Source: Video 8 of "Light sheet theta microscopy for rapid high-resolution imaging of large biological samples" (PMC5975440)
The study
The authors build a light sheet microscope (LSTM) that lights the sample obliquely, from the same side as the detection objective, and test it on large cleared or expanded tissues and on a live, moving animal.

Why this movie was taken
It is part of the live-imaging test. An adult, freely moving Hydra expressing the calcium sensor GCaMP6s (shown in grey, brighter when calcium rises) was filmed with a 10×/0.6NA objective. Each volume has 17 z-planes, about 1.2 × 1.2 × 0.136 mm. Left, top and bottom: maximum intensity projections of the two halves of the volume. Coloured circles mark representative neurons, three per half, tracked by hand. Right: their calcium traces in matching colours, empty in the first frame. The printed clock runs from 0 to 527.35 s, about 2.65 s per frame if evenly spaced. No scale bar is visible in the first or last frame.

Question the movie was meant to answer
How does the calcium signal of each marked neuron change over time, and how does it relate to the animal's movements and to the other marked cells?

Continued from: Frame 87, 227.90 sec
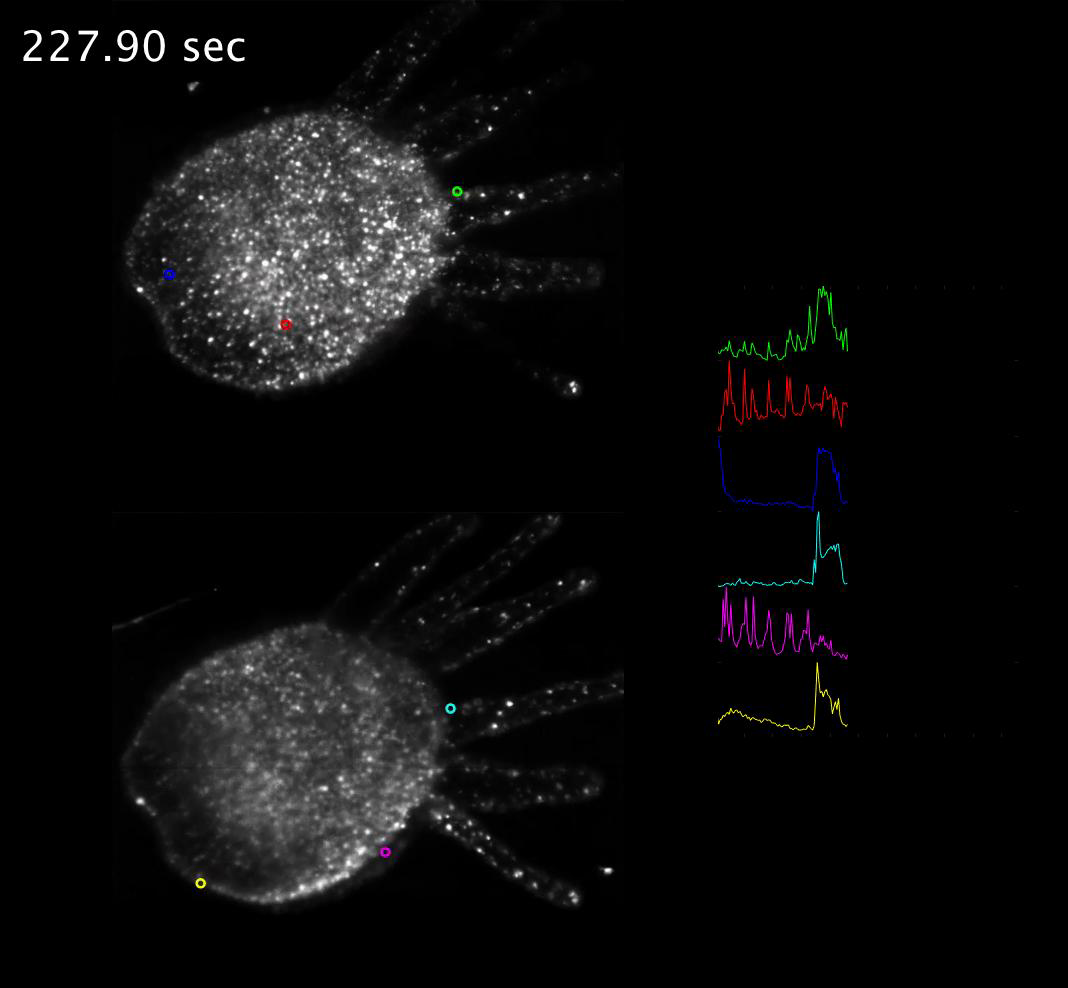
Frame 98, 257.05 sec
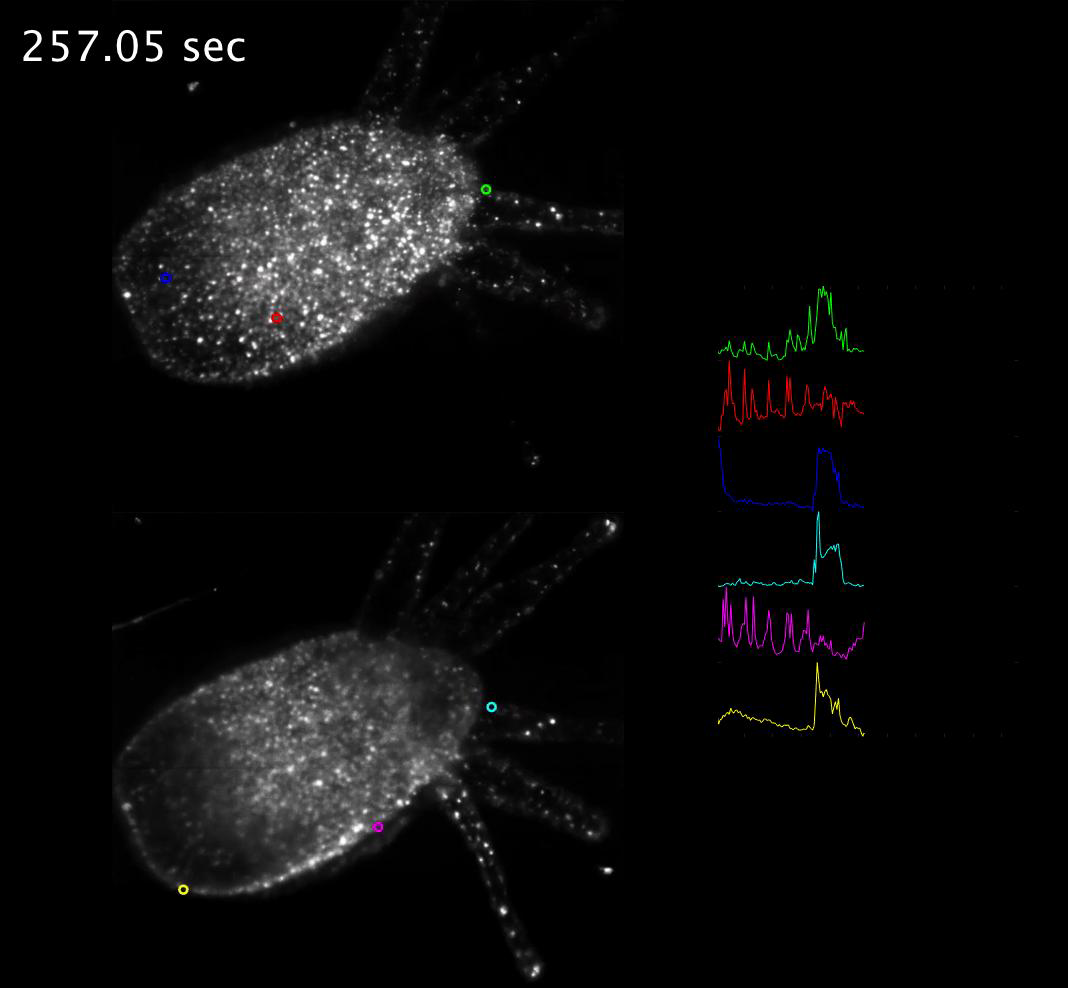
The polyp keeps relaxing: the column lengthens and narrows gradually, and the indentation near its aboral end smooths out. The aboral cell and the once-quiet tentacle-base cell stay at baseline throughout, so contraction-associated firing has probably stopped, letting longitudinal muscle lengthen. Endodermal circular muscle may help by squeezing the fluid-filled tube, but these traces do not report it. The tentacles spread, and the one nearest the margin cells lengthens and swings aborally.

The mid-body cell shows only small fluctuations, while the other tentacle-base cell settles to a low plateau after about 230 s. Extension is therefore proceeding without the sharp shared peaks, which weakens my earlier link between that network and elongation.

The margin cell nearer the tentacles climbs to about half its range, below its earlier peaks, and does so alone and in steps. Its marker moves from outside the bright body margin onto it, so the rise may not be calcium. The aboral margin cell has a small hump near 233 s, then falls to about its lowest level.

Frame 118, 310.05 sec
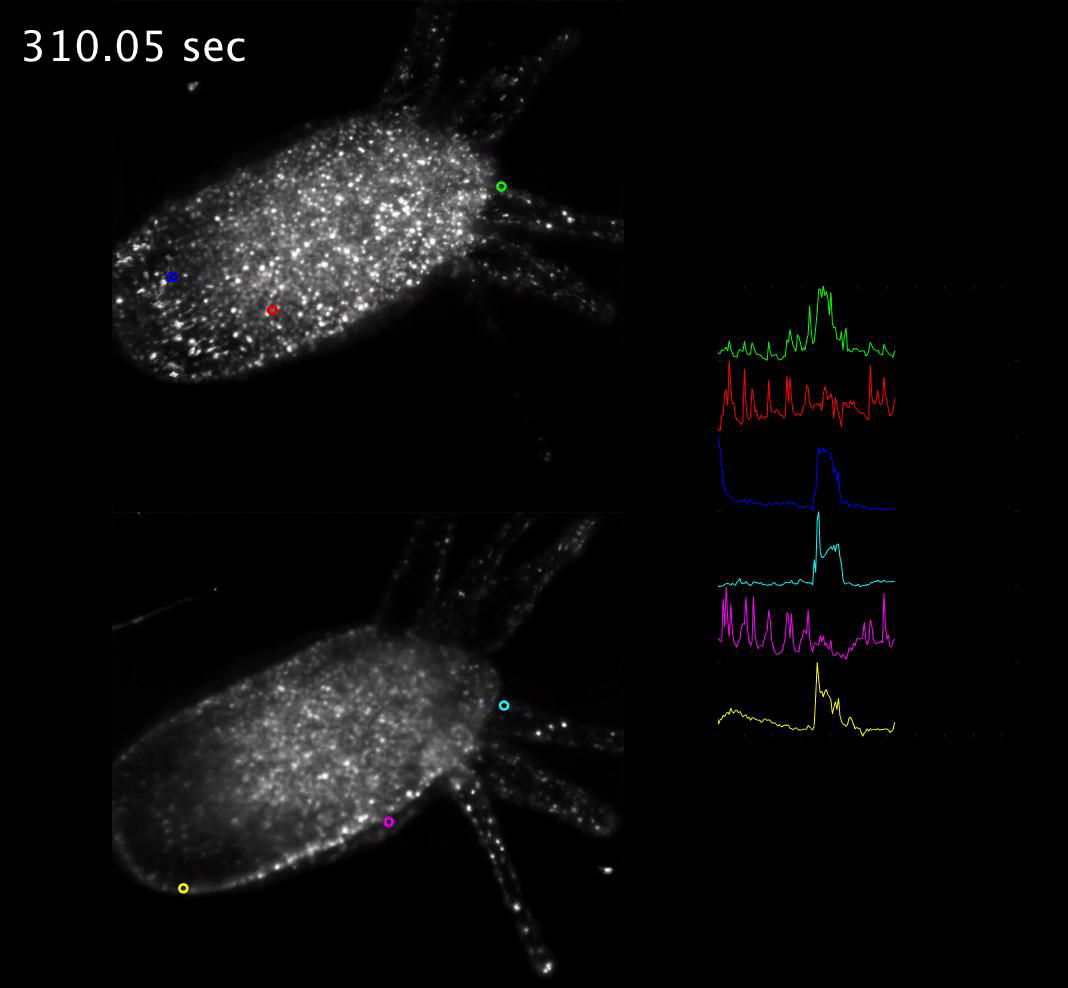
The shared slow rhythm returns as the polyp finishes extending, and then a new contraction appears to begin. The mid-body cell and the margin cell nearer the tentacles peak together near 267 and 291 s, with small matching rises in the tentacle-base cell that joined them before. This partly restores the link with elongation, though most lengthening came before these peaks, so the network probably does not drive it alone. The margin cell's matched peaks also suggest that it is tracked well enough to report calcium, though its lone rise by 257 s remains uncertain.

By 310 s many cells around the aboral end flash in the first half-volume, as at the earlier contraction's onset, and cells in one upper tentacle brighten. The column has not yet shortened, so crowding cannot explain the flash. Streaked aboral cells suggest that tissue is already moving during the volume scan. The second half-volume shows no flash or movement yet, probably because it is scanned first, so the burst began part-way through this volume. Contraction-burst neurons are probably firing again, but the marked contraction-associated cells remain near baseline, so their recruitment is not yet shown.

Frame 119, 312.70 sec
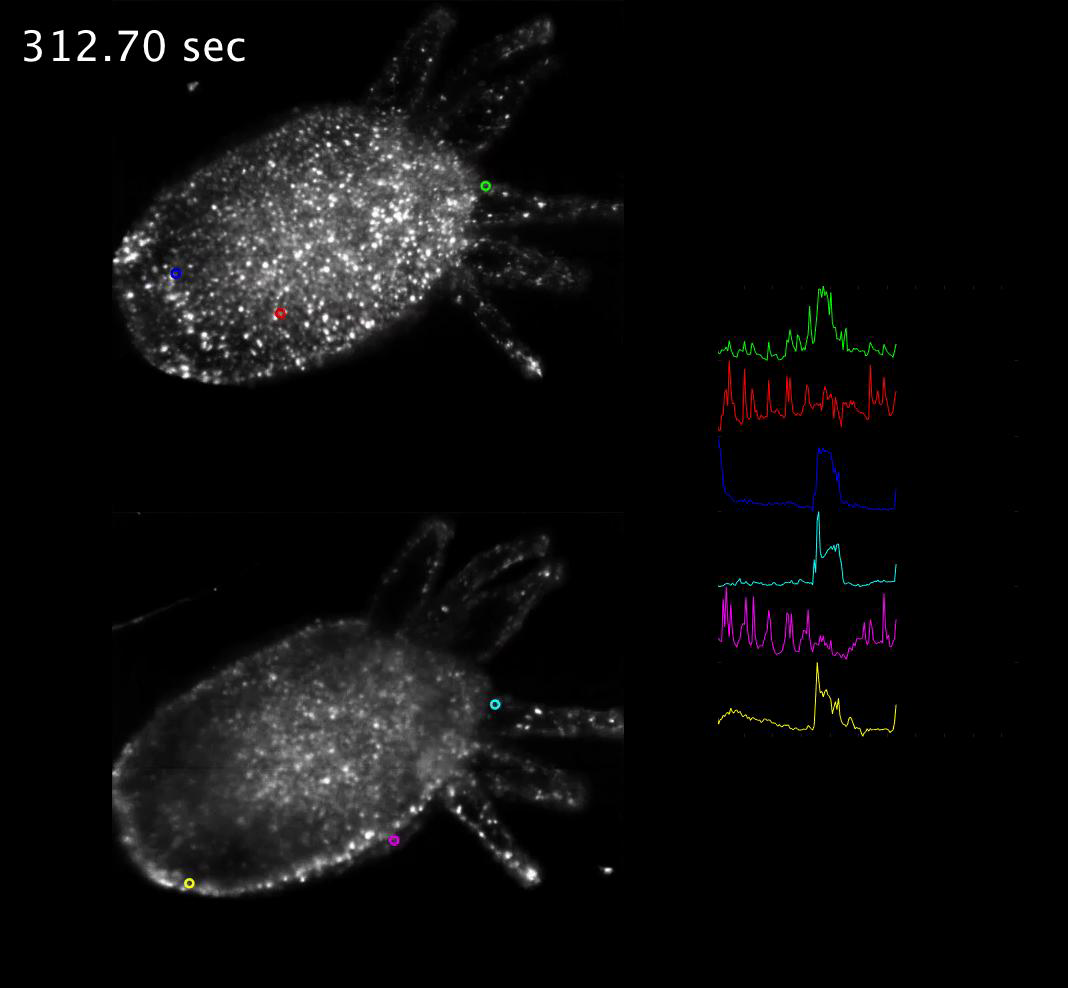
The second contraction is now under way, and the marked contraction-associated cells have joined it. The aboral cell, the once-quiet tentacle-base cell and the aboral margin cell all leave baseline in this one volume, reaching roughly a quarter to a third of their ranges. This supplies the recruitment missing at 310 s, and the aboral body wall brightens in the second half-volume too. Repeated recruitment of cells at both ends supports a body-wide contraction-burst network, although the tentacle-base marker still lies off clearly labelled tissue.

The column shortens modestly and widens as its oral end is drawn aborally, while the tentacles retract much more; the long lower one loses about 40% of its length. Tentacle muscle therefore again shortens faster than the column.

Unlike at the first onset, the mid-body cell and the margin cell nearer the tentacles also rise clearly. A rhythm event may coincide, or moving, crowding tissue may add signal, so this weakens the separation between networks at this moment.

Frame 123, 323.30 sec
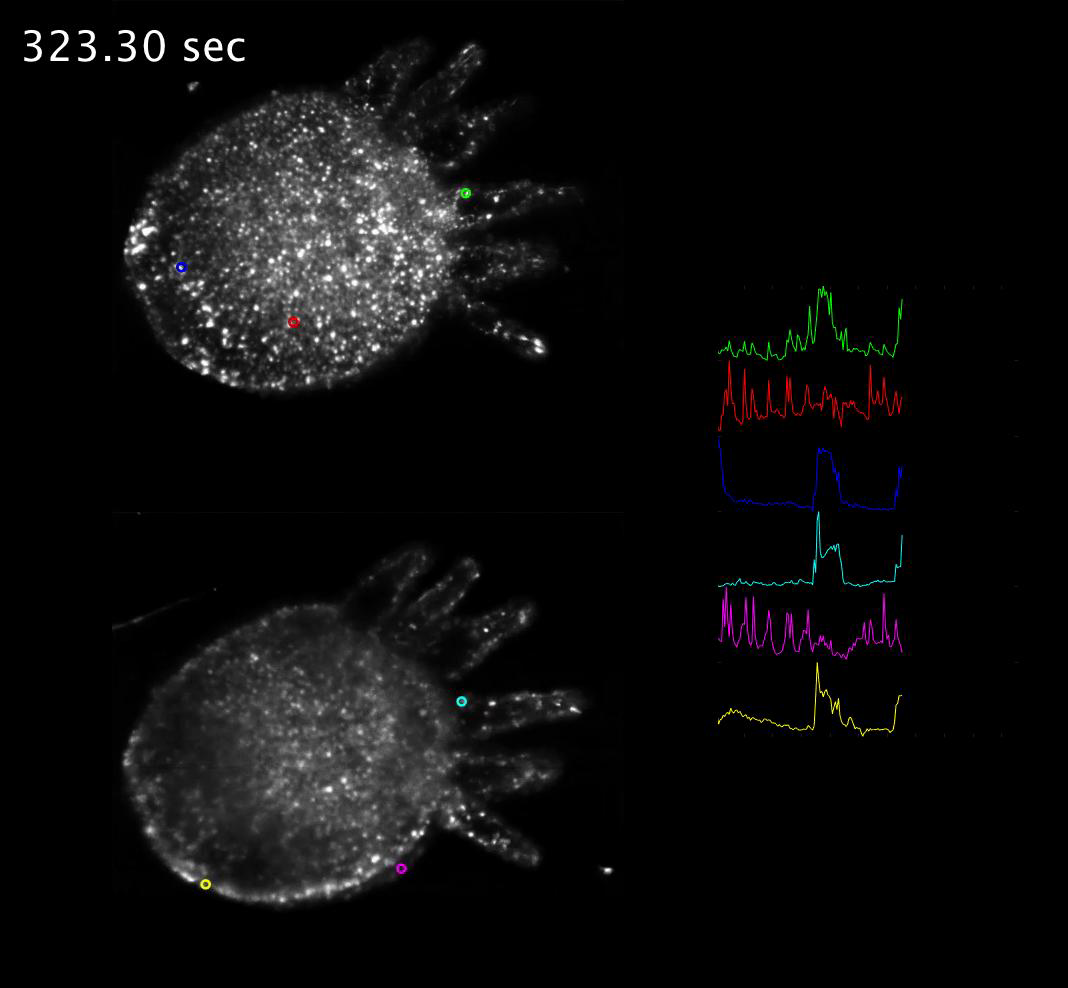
The contraction advances in pulses, probably because the contraction-burst network fires repeatedly. The cells around the aboral end fade by 315 s, flash again by 318 s, dim once more at 321 s and brighten at 323 s. The long lower tentacle re-lengthens a little after its first retraction, then shortens again by 321 s, suggesting its muscle partly relaxes between pulses. The column does not rebound visibly: it keeps shortening and widening until nearly round, as if slower column muscle sums the pulses.

The aboral cell climbs to over half its range, as does the aboral margin cell, and the once-quiet tentacle-base cell makes a late second jump, though its marker still lies beside clearly labelled tissue. The other tentacle-base cell, now visibly bright under its marker, rises to about three-quarters of its earlier maximum. Its strong recruitment in both contractions makes contraction-linked input likely.

The margin cell nearer the tentacles falls back, and the mid-body cell dips before partly recovering, while crowding increases. Their shared rise at 312 s therefore looks more like a coincident rhythm event than compression.

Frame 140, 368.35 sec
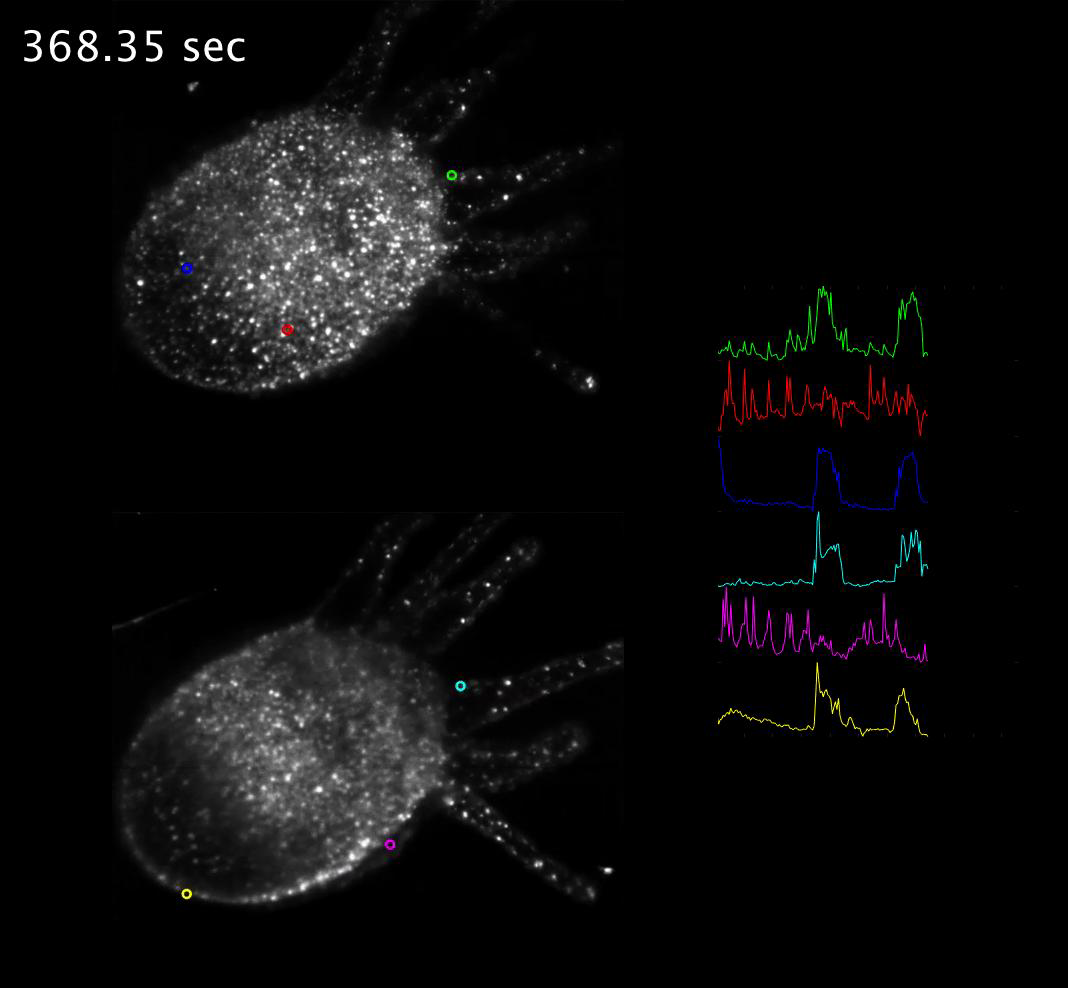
The polyp completes its second contraction and relaxes in the same order as the first: contraction-associated firing fades, tentacles extend, and the column lengthens last. The column rounds further until about 340–345 s with aboral cells still bright. By 352 s most of those cells have dimmed while the column remains nearly round; it then narrows, by about a tenth at 360 s, and is clearly longer by 368 s. Narrowing ahead of lengthening could mean that circular muscle helps squeeze the tube out, although the dim aboral edge makes length the less certain measure. This repeat strengthens the case that continued firing helps hold column muscle short.

The aboral cell peaks near 340–345 s and falls sharply by about 355 s. The aboral margin cell peaks earlier, near 325 s, and declines steadily. The tentacle-base cell recruited in both contractions stays visibly bright at 352 s, then is dark by 360 s. Its tentacle lengthens throughout, so this cell's calcium alone does not keep it contracted. The other tentacle-base trace fluctuates and stays partly raised, but its marker still lies off clear tissue.

The margin cell nearer the tentacles stays low, and the mid-body cell drops to its minimum near 355 s after small peaks, so the shared rhythm is again absent during contraction and early relaxation.

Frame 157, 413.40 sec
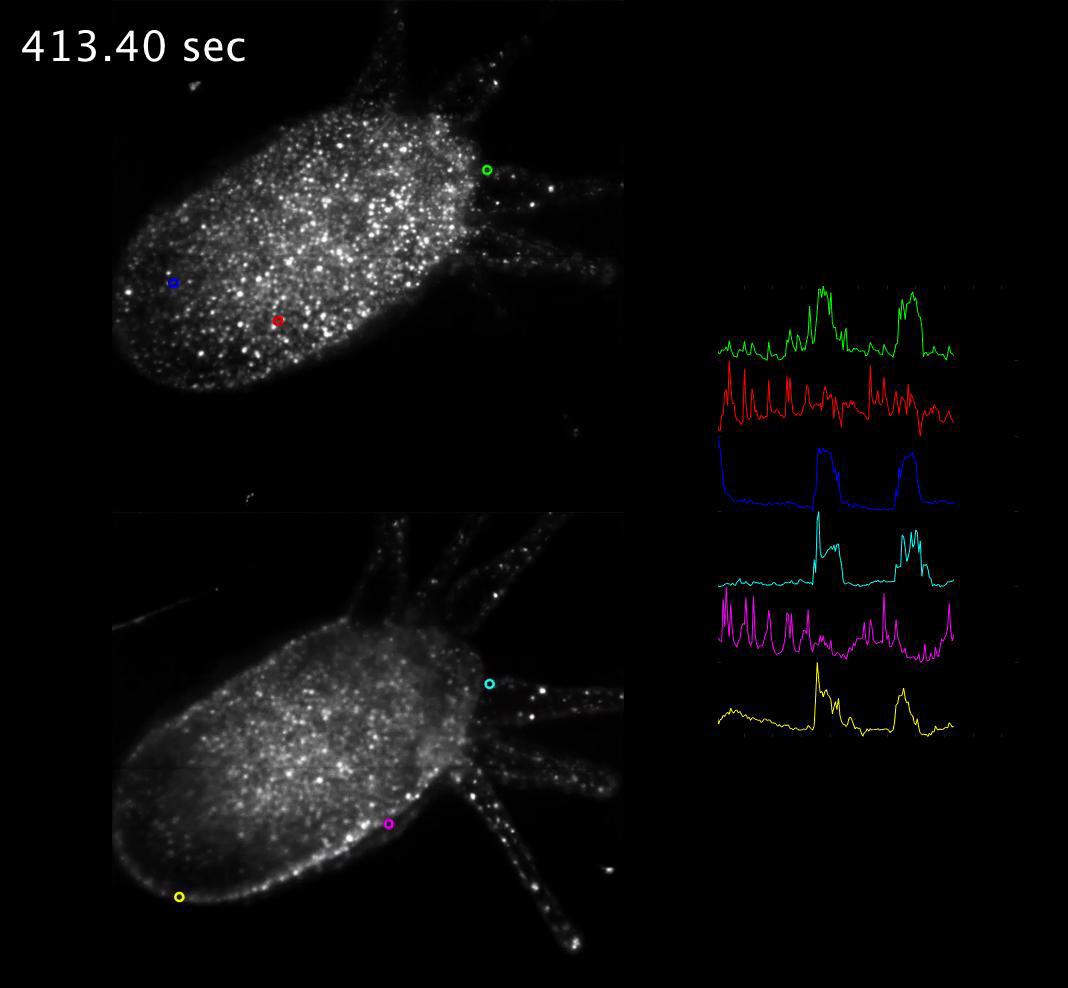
The polyp continues relaxing from its second contraction with contraction-associated firing off, and the shared slow rhythm may be starting to return. The column lengthens and narrows mostly before about 392 s, then slows. The oral end moves away while the aboral end stays near the edge of view. The long lower tentacle lengthens and swings aborally throughout, so tentacle movement again outlasts most of the column's change.

The once-quiet tentacle-base cell loses its remaining signal by about 376 s, and the aboral cell stays at baseline, as after the first contraction. The aboral margin cell creeps up only slightly.

The margin cell nearer the tentacles climbs after about 390 s and flashes visibly near 405 s, reaching the range of its earlier peaks before falling. Such a rapid rise and fall, with the column nearly still, fits calcium better than focus drift. The mid-body cell and the other tentacle-base cell show only small rises then, so network recovery is tentative. Most elongation again precedes this peak, supporting the view that the rhythm is not its main driver.

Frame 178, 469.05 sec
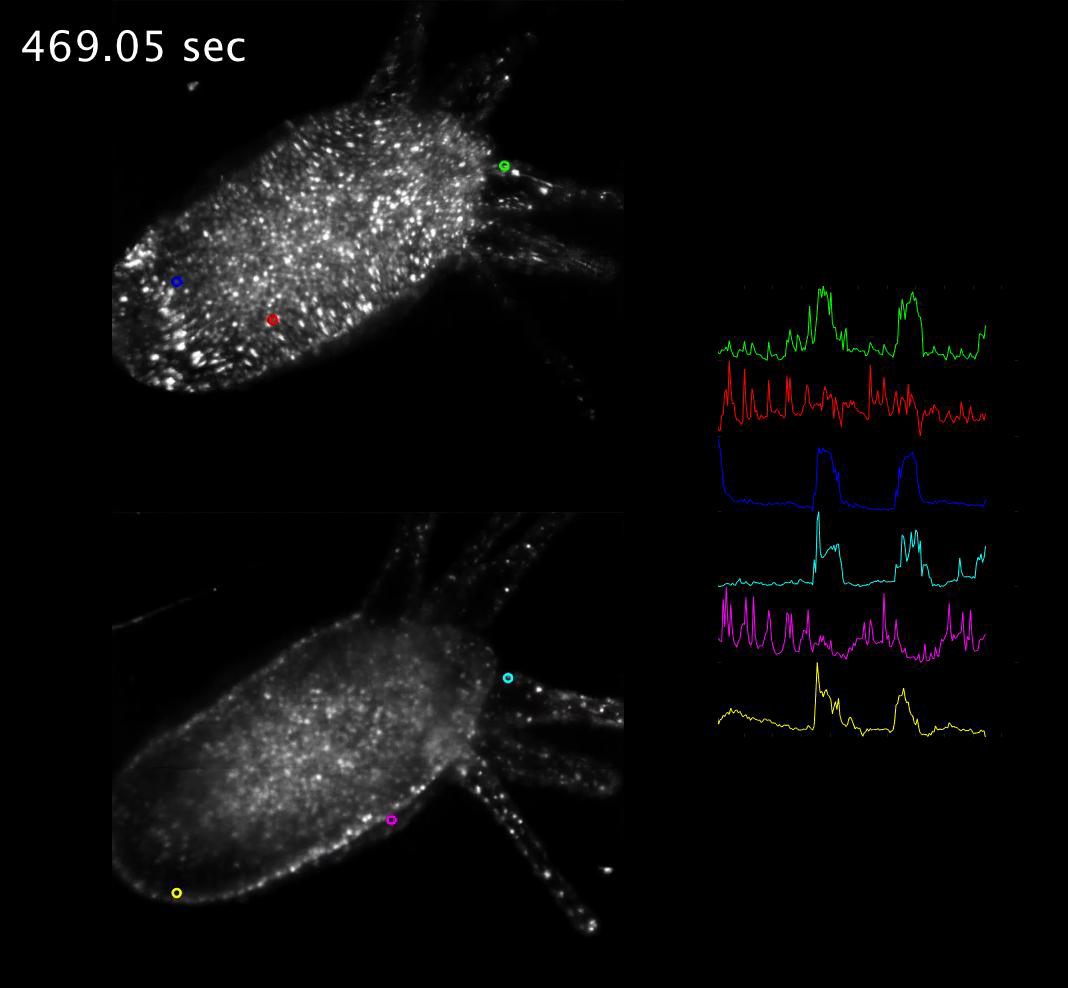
The polyp pauses near full extension, with the slow rhythm partly restored, and then appears to start a third contraction. The column lengthens only slightly up to 461 s. Over this time the margin cell nearer the tentacles peaks again near 430 and 443 s, after its 405 s peak. The mid-body cell and the tentacle-base cell that joined them before show only small rises, so network-wide recovery stays tentative.

The tentacle bearing both tentacle-base markers becomes active first. Both traces rise by about 458 s, and cells along this tentacle brighten by 466–469 s, while the aboral wall beside it in the same half-volume stays dim. At 469 s many aboral cells flash in the first half-volume, as at the two earlier onsets, while the column is still extended and its cells streak from movement during the scan. Contraction-burst neurons are probably firing again, about 160 s after the second onset and 140 s between the first two.

The lead suggests oral activity before this burst, but not that it triggers it; the second onset showed no such lead. In other Hydra, neurons around the tentacle base can fire before the body circuit, more readily under bright blue light (PMC8144215).

The aboral cell and aboral margin cell remain near baseline. The margin cell's half-volume was probably scanned before the flash.

